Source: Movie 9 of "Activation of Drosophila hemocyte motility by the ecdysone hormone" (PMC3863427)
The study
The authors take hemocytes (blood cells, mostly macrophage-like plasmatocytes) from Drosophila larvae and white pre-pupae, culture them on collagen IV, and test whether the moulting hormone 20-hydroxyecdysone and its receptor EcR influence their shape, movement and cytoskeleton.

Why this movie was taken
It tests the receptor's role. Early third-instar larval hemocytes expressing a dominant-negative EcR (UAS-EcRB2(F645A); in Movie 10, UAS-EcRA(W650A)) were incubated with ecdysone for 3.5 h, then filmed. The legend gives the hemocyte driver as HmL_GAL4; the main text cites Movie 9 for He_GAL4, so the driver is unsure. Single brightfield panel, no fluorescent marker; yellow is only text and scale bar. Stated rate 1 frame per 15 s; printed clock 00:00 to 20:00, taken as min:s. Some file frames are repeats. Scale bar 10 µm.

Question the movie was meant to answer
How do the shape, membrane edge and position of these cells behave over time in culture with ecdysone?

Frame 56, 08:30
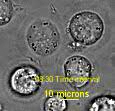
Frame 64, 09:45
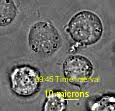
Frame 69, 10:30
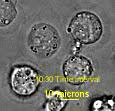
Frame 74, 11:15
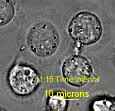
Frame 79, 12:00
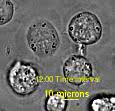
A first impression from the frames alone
Delayed, then rapid uptake of a bead that stays optically intact and keeps moving around the cell. Seen: the bead sits outside the rim for about 10 min. It changes from bright to a pale ring to a dark sphere by 09:45, before it enters. It is at the tip of a membrane cone at 10:15-10:45, inside the rim by about 11:30, and then travels around the cell periphery and inward until 20:00 without changing size. Inference: a long tethered phase with a change of height, followed by a fast phagocytic phase and phagosome transport. If so, dominant-negative EcR does not abolish uptake in this cell. EcR is known to promote phagocytic competence in plasmatocytes, so this exception merits a check. The bead could instead be riding over the top of the cell.

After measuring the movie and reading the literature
One stray particle held, then probably swallowed
In one fly blood cell, expected to carry a disabled hormone receptor, a stray 2-micron particle stayed at the visible edge for about ten minutes and then moved inside the outline within about two, which is probably but not provably swallowing and fits the reduced, not absent, eating already reported for such cells.

One particle in one round hemocyte is the whole of this finding. What cannot be tested comes first: there is no membrane dye, z-stack or acid sensor, so entry into the cell is inferred, and expression of the dominant-negative receptor in this cell is unverified.

What is seen is solid. The film holds 81 distinct images. The sphere's centre stays about 1 to 1.5 µm outside the visible rim until about 9 min, crosses near 10.9 min, and the whole sphere is inside by about 12.5 min. Before crossing it turns from bright to dark, while the flat neighbour and the cell's own rim do not change in step, so the field did not drift out of focus. Afterwards it stays dark, runs along the edge at about 2.4 µm per minute, and ends about 4 µm inside, while the interior rotates by only about 10 degrees. That rotation measure is coarse and failed one control interval.

Phagocytosis is the best reading, at about 60%. Two things lowered it. Fig. 3 shows dominant-negative cells with actin reaching well beyond the cell body, and a faint band surrounds this cell outside the visible rim. If that is a thin lamella, the particle may have been on or in the cell's margin from the start, and the ten minutes would not be a pure binding lag. The test could not decide, because its positive control gave no clear edge. Also, only 1 of 4 lasting contacts noticed ended in entry: a second spot on this cell, one in the probable Movie 5 and one in the probable Movie 10 stayed out. A path beneath or over the cell remains possible.

No beads were added in this study. Nor is the event an exception to the role of the receptor. The nearest paper opened shows that hemocytes blocked in EcR keep the larval level of phagocytosis, and that about 40% still take up particles at prepupa, against 88% of controls. The lag cannot be assigned to the receptor: a cell expected to have normal EcR carried a particle for about 12 min without swallowing it.

The source paper does not show or plot this event in the passages, Figs 3 and 4, or the supplement. What is left as new is a brightfield time course of one particle in one cell. Movie number and driver remain uncertain.

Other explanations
1. Already on, under or inside a thin lamella from the start, then moved into the cell body (so the lag is not a binding-to-uptake lag): about 15%. For: Fig. 3 shows F-actin reaching well past the microtubule-filled body in He>EcRB2(F645A) cells; faint band outside this cell. Against: in Fig. S2B the HmL-driven cells are rounder with a narrower actin margin; the band may be optical.

2. Slides beneath the cell: about 12%. For: dark before crossing, and a loose sphere in other9 is also dark with a bright ring. Against: about 2 µm must fit under an adherent cell; no rim distortion afterwards.

3. Rides over the top: about 7%. For: one focal plane. Against: steady contrast inward.

4. The cell's own bleb or granule pulled back: about 5%. For: present from frame 1, no arrival seen. Against: sharp, refractile sphere larger than most granules.

5. Focus drift or duplicate frames: below 1%.

A causal claim that dominant-negative EcR makes the lag is not tested; a cell expected to have normal EcR holds a particle about 12 min without entry.

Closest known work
PMC3812043 (opened), nearest: hemocytes with dominant-negative EcR keep the larval phagocytic level ex vivo; at prepupa about 40% versus 88% are pHRodo-positive in vivo; attachment and internalisation of E. coli are reduced, not abolished; F645A and W650A forms tested. Same: cells blocked in EcR still phagocytose. Differs: population measures, labelled targets, no single-particle time course. Left as new: only a brightfield time course of one particle in one cell.

PMC7262594 (opened): fly embryonic macrophages draw in debris with filopods or envelop it with lamellipods. Differs: embryo, in vivo, actin mutants.

Not opened, abstracts only: PMC5719076 (phagosome transport depends on size); PMC2991294 (variable cup engulfment model); PMC3972680 (phagosome maturation in adult fly hemocytes).

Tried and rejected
Focus drift as cause of the bright-to-dark change: rejected by flat-neighbour and rim controls. Whole-cell rotation as cause of the orbit: rejected at coarse resolution, with one failed control interval. First tracker at 46-61: snapped to rim, replaced. Granule co-motion as proof of inside: offsets too variable. Membrane cone as a number: weak. Diameter at 79-105: unusable. Lamella test: undecided, positive control gave no clear edge. Second-particle tracking: search was limited to outside the rim and often sat at its inner limit, so non-entry rests on the pictures. Uptake elsewhere: ringed body in other8 looks like folded protrusions; a free sphere in other4 passes cells.

